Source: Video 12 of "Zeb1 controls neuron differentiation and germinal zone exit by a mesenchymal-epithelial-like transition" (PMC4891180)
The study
The authors raise or lower the transcription factor Zeb1 in granule neuron progenitors and granule neurons (CGNs) from early postnatal mouse cerebellum, and test effects on differentiation, polarity, adhesion and migration. They also co-express single candidate genes with Zeb1.

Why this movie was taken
It is one of a set comparing cell contacts in control cells, Zeb1 over-expressing cells, and Zeb1 cells given one extra gene. Here dissociated CGNs over-express Zeb1 together with Chl1, an adhesion molecule. Green is JAM-C-pHluorin, a tagged adhesion receptor used to label adhesions; red is H2B-mCherry (nuclei). Zeb1 and Chl1 have no colour of their own here. Single panel, spinning disk confocal. The printed clock (h:min:s) runs from 01:54:15 to 03:24:12 over 46 frames, about 2 min apart. Scale bar 10 µm.

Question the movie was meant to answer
What do contacts between CGNs look like over time when Zeb1 and Chl1 are expressed together?

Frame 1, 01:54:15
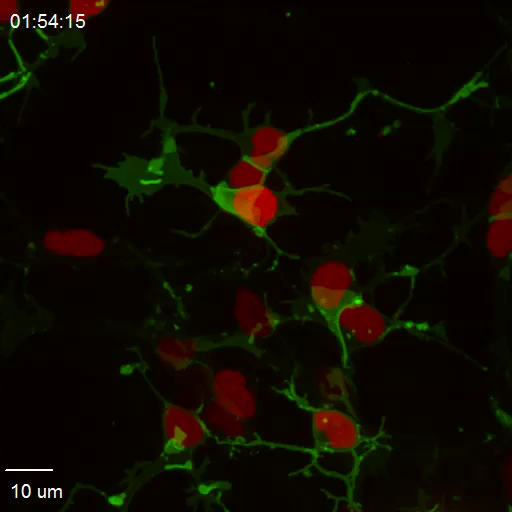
These are postmitotic or nearly postmitotic granule neurons and their progenitors, which normally leave the outer germinal layer by polarizing, extending processes and strengthening adhesion to neighbours. In other work, JAM-C binds the polarity protein Pard3, which promotes its surface delivery and the adhesion that accompanies germinal zone exit. Zeb1, best known for driving epithelial–mesenchymal transitions, tends to repress polarity and adhesion genes, so adding back Chl1, an L1-family adhesion molecule, asks whether one such gene is enough to let Zeb1 cells build contacts. The pHluorin tag fluoresces at neutral pH and dims in acidic vesicles, so JAM-C signal mainly reports receptor exposed at the surface.

Contacts already exist at the start. Three clustered somata share JAM-C-rich borders, and one carries a broad, sharp-edged patch of receptor across part of its nucleus, probably a sheet of membrane apposed to a neighbour. A second pair has a similar patch plus a small intense spot between the cells. Intense bars also sit on a flat lamella beside the cluster, probably where processes cross or touch it. Cells carry long or branched neurites, while some nuclei show little JAM-C around them. How stable these contacts are, one frame cannot say.

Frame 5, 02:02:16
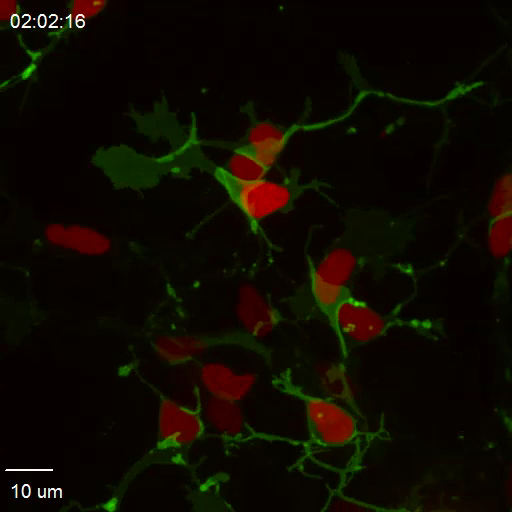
The granule neurons keep their soma–soma contacts while the membrane around them remodels quickly. JAM-C still lines the borders in the three-cell cluster and the pair at the field's edge, so these adhesions outlast eight minutes of movement. In the lowest cluster cell, the nucleus shifts about 2 µm away from the JAM-C-rich side and the patch over it narrows to a rim; the overlapping membrane is probably sliding or retracting rather than the cells separating.

In the central pair, the intense spot lengthens into a strip along the lower soma, suggesting a growing contact or receptor clustering, while a thin new process rises from the edge of the JAM-C-rich membrane beside the upper nucleus.

Beside the cluster, the upper cell's process withdraws its long slender extension and spreads a second fan, which comes to meet the lamella already lying below it. The intense bars there change every couple of minutes and largely give way to an arc where the two sheets meet, so they look like transient overlaps or folds, not mature adhesions. Actin-driven protrusion could account for this speed, though actin is unlabelled.

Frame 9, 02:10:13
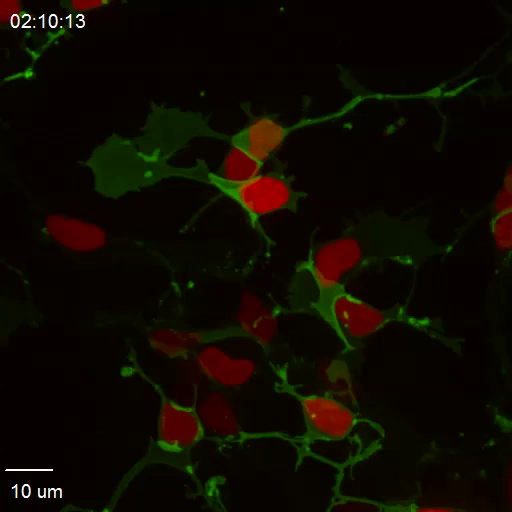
The granule neurons still hold their soma–soma contacts, but their nuclei slide relative to JAM-C-bearing membrane. In the central pair, the upper nucleus moves about 3 µm away from its partner, exposing the JAM-C-rich domain that overlapped it, while receptor still lines the lower soma in a thinner strip. The gap between the two nuclei grows by only about 1 µm because the lower one follows. The cluster's top nucleus does the opposite and becomes fully overlapped. Nuclear movement within a soma and sliding between overlapping cells could both explain this; JAM-C does not distinguish them.

The pair also probes its surroundings: its upper process collapses and a shorter one regrows. A thin bridge to the JAM-C spot beside a neighbouring nucleus, already traceable at the start but faint and broken around 02:02–02:06, is continuous again by 02:08, so this is probably a weak standing contact that thickens rather than a new one. The lowest cluster cell meanwhile withdraws its branched process to a stub.

Beside the cluster, the two fans trace to separate stalks, with the shortened JAM-C bar at their shared edge, which supports a contact between two cells.

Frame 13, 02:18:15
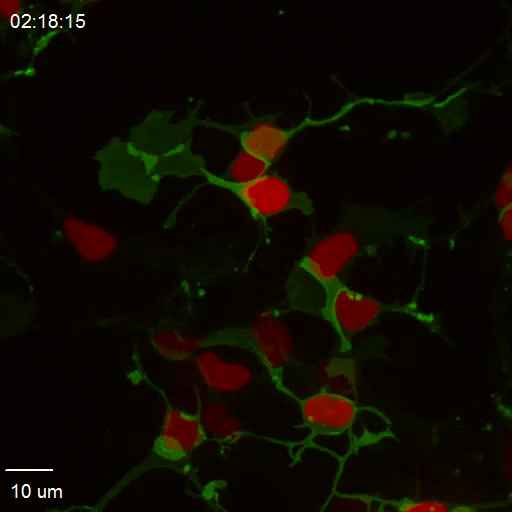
The granule neurons keep their soma–soma adhesions while motile processes remake contacts within minutes. Beside the cluster, the two fans nearly disengage by 02:14, then overlap again, and by 02:18 JAM-C marks a longer, branched junction between them. Receptor may be clustering there, but two stacked membranes would also look brighter. This break and recovery supports a dynamic contact between two cells.

Between the lower cells, a branched growth cone advances as a neighbour's weakly labelled nucleus moves about 5 µm toward it. They meet by 02:16, and the process then lies along that soma, probably a new contact. The neighbour also keeps the JAM-C spot at its opposite end, so its nucleus moves without dragging that site along.

In the lower-left cell, the basal JAM-C crescent becomes a broad cup overlapping the nucleus, again suggesting nuclear or membrane sliding. The isolated cell with little JAM-C shifts its nucleus about 3 µm, so nuclear movement here does not require a visible JAM-C-rich contact.

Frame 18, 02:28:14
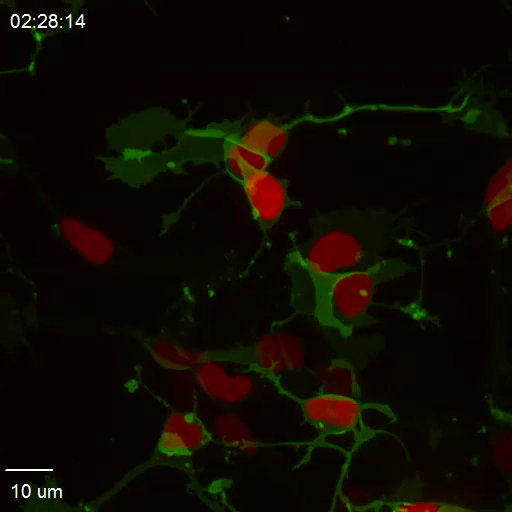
The granule neurons now build broader overlaps where they already touch. Beside the cluster, the lower cell's fan spreads back toward the somata from about 02:20, reaching them by 02:26; JAM-C-bearing membrane then folds over the middle nucleus from both sides, leaving only a spindle of it uncovered. A new JAM-C bar forms where this fan crosses the upper cell's stalk, while the fan–fan junction shrinks from branched to a short bar. Contact area is thus shifting between sites; stacked membranes probably add to the brightness.

In the central pair, the lower nucleus moves about 3 µm toward its partner, which rounds up, so the gap exposed earlier closes from about 3 to 1.5 µm, leaving a JAM-C-lined border. The lower process broadens and shortens, consistent with membrane being drawn into the contact side.

Among the lower cells, a looped process opens into two free branches by 02:28, so not every touch lasts. The branched process still touches its weakly labelled neighbour through a short side branch, even as that nucleus shifts about 3 µm, which supports a real contact there.

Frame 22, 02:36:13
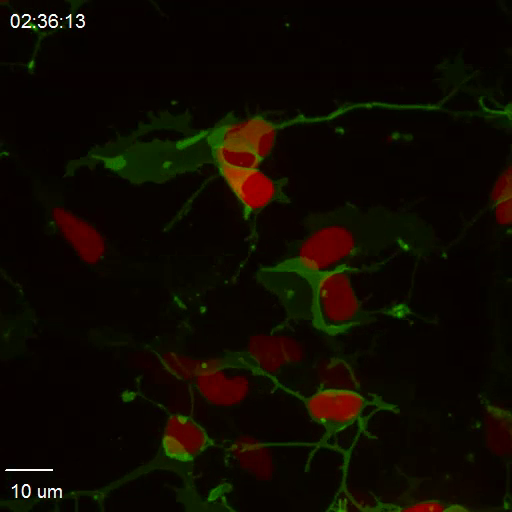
The granule neurons keep their soma contacts while shifting contact area between lamellae and somata. Beside the cluster, the upper fan opens from within at 02:30 and thins to a ragged rim, while the other fan's leading tip advances about 5 µm. Their JAM-C-rich junction travels about 4 µm outward too, so receptor stays clustered at a contact that moves with its cells. The JAM-C bar at the fan–stalk crossing also survives, shorter and thicker, so at least these overlaps are not fleeting. Within the cluster, JAM-C-bearing membrane spreads back over the lower nucleus, reversing its early narrowing.

In the central pair, the lower nucleus moves about 3 µm into the JAM-C-rich side, which narrows to a thin cup around it as the opposite broad process collapses to a thread.

Among the lower cells, a second weakly labelled nucleus, beside the lower-left cell, creeps about 2 µm until 02:34, then jumps about 4–5 µm in one interval, leaving the side process that crossed it in place. Saltatory nucleokinesis is typical of migrating granule neurons; passive displacement remains possible.

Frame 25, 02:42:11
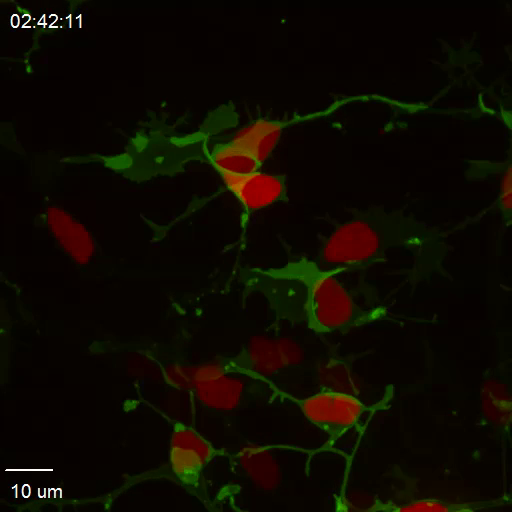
The granule neurons now loosen one soma contact while keeping others. In the central pair, the upper nucleus moves about 5 µm away from its partner, ending its overlap with the JAM-C-rich membrane by 02:40. It moves toward its cell's faint lamella, which spreads and puts out spiky protrusions on that side, as expected if the cell is migrating away. A thin JAM-C line still runs beneath this nucleus, so complete separation is not shown.

Beside the cluster, the flap over the upper soma lifts off and becomes an outward lobe by 02:42. The upper fan retracts to short spikes, and its far end tapers to a thread. Both the outer junction and the stalk bar survive this, and a new JAM-C patch forms between them, which supports durable adhesion more than chance overlap, although folded membrane could also be bright.

In the lower-left cell, the nucleus moves about 3 µm toward the JAM-C cup, which now covers half of it. Nuclei can thus move either toward or away from receptor-rich membrane.

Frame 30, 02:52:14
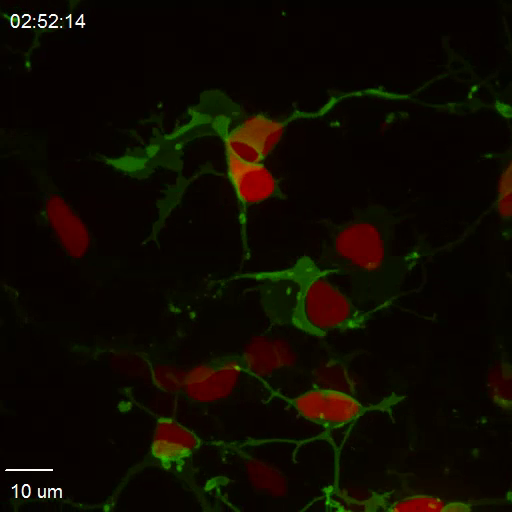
The granule neurons pull apart further at one soma contact, but only after a brief return. In the central pair, the upper nucleus moves back about 3 µm and tapers against its partner's JAM-C-rich apex by 02:44–02:46, then retreats 4–5 µm and rounds up, leaving a gap of about 7 µm. The taper suggests adhesion or confinement; actomyosin pulling could drive the reversal, but is unlabelled. Faint membrane still lies between the cells, so nuclear separation need not mean detachment. The lower cell's JAM-C-rich process meanwhile extends to cross the cluster's thin downward process by 02:50, a possible new contact.

The cluster somata stay joined, and the fan junction persists as the stalk bar branches beside a new JAM-C wedge. On the side process, a growth-cone-like swelling appears part-way along and reaches the tip by 02:48–02:50, resembling the actin waves of hippocampal neurites (PMC4805541), though actin is unlabelled.

Among the lower cells, the branched process no longer lies across its weakly labelled neighbour and ends at a brighter nucleus beside it, weakening my earlier case for a lasting contact. The same cell's straighter side process, until now joined to the lower-left cell only by a faint strand, gains a beaded JAM-C-bearing link to it.

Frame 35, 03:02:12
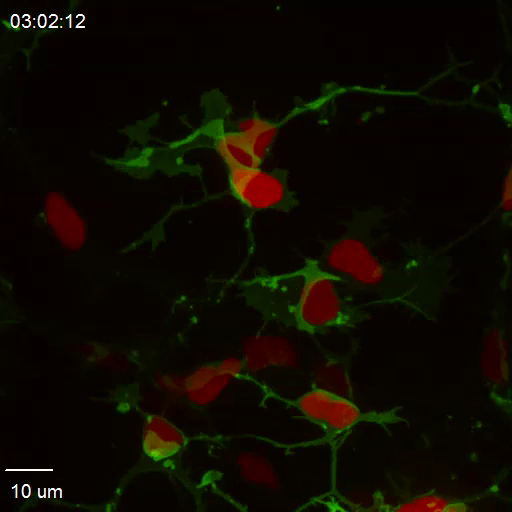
The granule neurons keep their main adhesions while reaching out from their free sides. In the central pair, the upper cell's lamella, on the side next to its partner, spreads about 9–10 µm outward, mostly after 02:58. Its nucleus elongates and shifts about 3 µm, pointing toward that lamella by 03:02 and coming back to within about 3 µm of its partner's nucleus. Nuclear advance behind a protrusion fits migration, now on a different heading, so the earlier retreat was not steady departure. The lower cell's opposite lamella also widens as its JAM-C-rich domain thins and becomes speckled, perhaps from folding or receptor redistribution.

In the cluster, the lowest cell moves its nucleus about 2 µm outward behind a lamella that peaks near 03:00, yet JAM-C still lines its soma border. Its downward process thickens where it crosses the central pair's process, and its side process narrows as it gains a thread to the fan above; these crossings are possible contacts. The outer fan junction and stalk bar persist in thinner form.

The straight side process among the lower cells still reaches the lower-left cell after ten minutes, supporting a lasting contact there.

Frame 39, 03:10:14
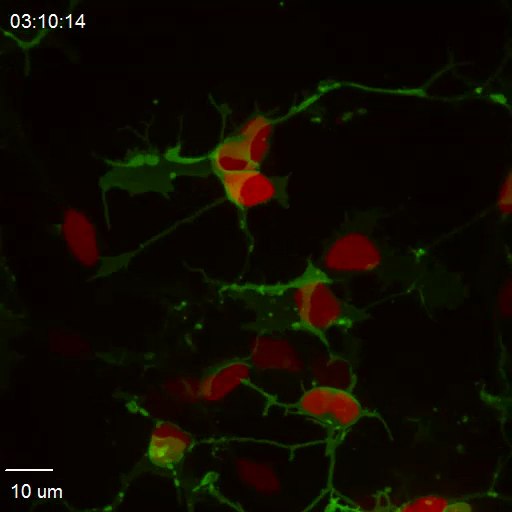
The granule neurons trim exploratory membrane while JAM-C-rich sites persist, and one nucleus starts to slide past such a site. In the central pair, the lower nucleus pushes through its JAM-C-rich cup from 03:04, so the receptor now forms a band across it with nucleus on both sides. In migrating granule neurons elsewhere, somata likewise translocate past JAM-C plaques (PMC4289176). This cell also extends a JAM-C-rich process to the cells below by 03:06–03:08. The upper nucleus rounds up and shifts back about 1–2 µm as its outer lamella thins, so its advance has stalled.

Beside the cluster, the upper cell's fan and lobe collapse to branched threads by 03:06–03:08, yet the outer junction and stalk bar stay bright as the other fan reshapes beneath them. Selective retention of receptor-rich overlaps strengthens the case for adhesion, although collapsing membrane could fold and brighten there too.

The lowest cluster cell's growth cone advances about 10 µm as the isolated nucleus moves 4–5 µm toward it. They meet by 03:10 without a bright JAM-C patch, so this is an encounter rather than a proven adhesion. The thread to the fan disappears after 03:08. The downward process lets go of its crossing by 03:06 but touches the pair's process again by 03:10, so this contact can re-form. The cluster's soma borders stay joined.

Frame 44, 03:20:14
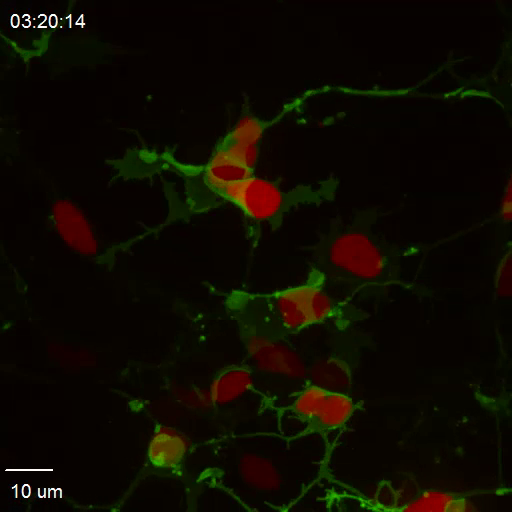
The granule neurons now shift membrane and nuclei around adhesions that mostly hold. In the cluster, the lowest cell extends a free-side lamella about 10 µm, first broad and then narrow and ragged, and its nucleus follows by 2–3 µm. JAM-C still lines its trailing soma border, so traction probably stretches the cell without breaking contact. The top nucleus becomes largely overlapped by JAM-C-bearing membrane.

Beside the cluster, the outer fan narrows while a new lamella spreads near the soma from 03:16 and crosses the side process by 03:20. The outer junction condenses from a bar into a rounded patch, and the stalk bar persists.

In the central pair, the lower nucleus moves another 3 µm toward its side process, away from its partner. The JAM-C band widens to cover about two-fifths of it, while the JAM-C-rich region itself barely moves. The nucleus thus seems to slide past a receptor site that stays put. Its apex shrinks to a knob, and the lower process that reached the cells below is lost.

The cluster's downward process stays at or close to the pair's side process, where a JAM-C-rich swelling forms by 03:20. That supports a renewed contact, although folded membrane could also brighten there.

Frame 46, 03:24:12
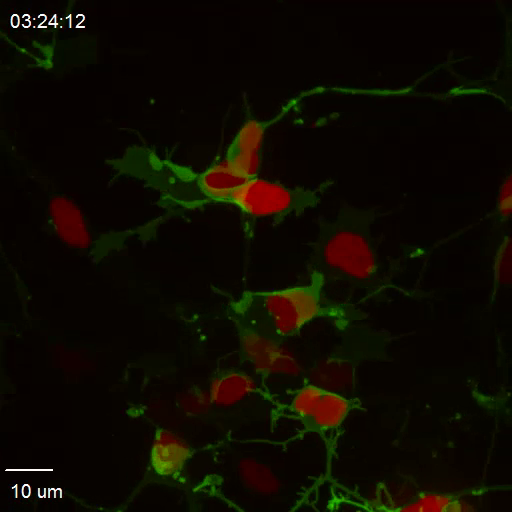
The granule neurons end the movie still joined at their main JAM-C-lined sites, while nuclei and lamellae keep moving around them. In the cluster, the lowest nucleus elongates and its leading edge advances about 2 µm toward the free-side lamella, even as that lamella shrinks, yet its trailing soma border holds. The top soma straightens and a notch opens against the middle cell, so part of that overlap is peeling back.

Beside the cluster, the near-soma lamella leaves the side process and spreads outward to meet the outer fan. Its withdrawn edge brightens into an arc, probably folded membrane, while the outer junction and stalk bar persist.

In the central pair, the lower nucleus slides 2–3 µm farther toward its side process. Its front half is now beyond the JAM-C-rich membrane, which trails on the side facing its partner, and the two nuclei end about 8 µm apart. Over the movie this nucleus has travelled about 15 µm net, the clearest directed movement here. The JAM-C swelling on the side process shrinks, but the cluster's downward process still reaches it.

Over 90 minutes, the cluster's soma contacts outlast most process contacts; crediting Chl1 requires the Zeb1-only comparison.

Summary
These granule neurons and progenitors balance adhesion against motility: JAM-C-rich contacts hold neighbours together while protrusions, and probably unlabelled actomyosin forces, move membrane and nuclei around them. Contacts already existed at 01:54. The three-cell cluster stayed joined to 03:24, although its overlaps were reshaped, with JAM-C-bearing membrane folding over the middle nucleus by 02:28 and a notch opening beside the top soma at the end.

Beside the cluster, two fans nearly parted at 02:14 and overlapped again by 02:18. Their JAM-C junction then travelled with them and outlasted collapse of the upper fan by 03:08. The central pair loosened: its upper nucleus left the JAM-C-rich overlap by 02:40, came back at 02:44–02:46 and again near 03:02, and the two nuclei ended about 8 µm apart, though full detachment was never shown. The lower nucleus of this pair travelled about 15 µm net, roughly 10 µm per hour, and from 03:04 slid past its own JAM-C-rich region, which stayed nearly still. Other process contacts formed and broke within minutes, and several other nuclei jumped or reversed, so adhesion here coexisted with movement that was directed in some cells and not in others.

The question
Partly. With Zeb1 and Chl1 expressed together, contacts are JAM-C-rich borders and broad soma overlaps, plus smaller bars and patches where lamellae or processes cross. Cluster borders last the full 90 minutes (01:54, 02:18, 02:42, 03:02, 03:24), and a fan junction persists from about 02:18. The central pair loosens from 02:36 onward, and many process contacts are brief, so durability varies.

The movie alone cannot say whether Chl1 causes the lasting contacts: neither Zeb1 nor Chl1 is visible in individual cells, and it holds no comparison cells. The companion Zeb1-only movie has much sparser JAM-C: bright signal covers about 0.3–0.6% of the field, against 2–2.8% here and 1–1.5% in the control movie. This fits restored contacts, but it is one field each, display and expression may differ, and at least one Zeb1-only pair also keeps a JAM-C-lined border for most of its movie. Stacked membranes can also brighten JAM-C signal without adhesion.

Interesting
1. The fan junction travels and condenses from a branched line to a rounded patch while the surrounding lamella retracts. Receptor may be retained there, stabilizing the contact. Moderately sure of persistence, unsure of adhesion; test with photobleaching of JAM-C, a uniform membrane marker and Chl1 imaging.

2. The central pair's lower nucleus passes from one side of a JAM-C-rich region to the other between 03:04 and 03:24, and a weakly labelled nucleus jumps 4–5 µm just after 02:34, leaving the process across it behind. In other granule neurons, somata move past JAM-C plaques that then collect in the trailing process (PMC4289176), so JAM-C-rich membrane may serve as an anchor the nucleus is pulled past. Sure of the motion, unsure of the cause; test by imaging centrosome and actomyosin, and by inhibiting myosin II.

3. JAM-C-bearing membrane covers the middle cluster nucleus from both sides, leaving a sharp-edged spindle bare (02:42, 03:02). A neighbour may be wrapping this soma, or the cell's own surface may be patterned. Sure of the pattern, unsure which; test with differently coloured membrane labels in neighbouring cells and volumetric imaging.

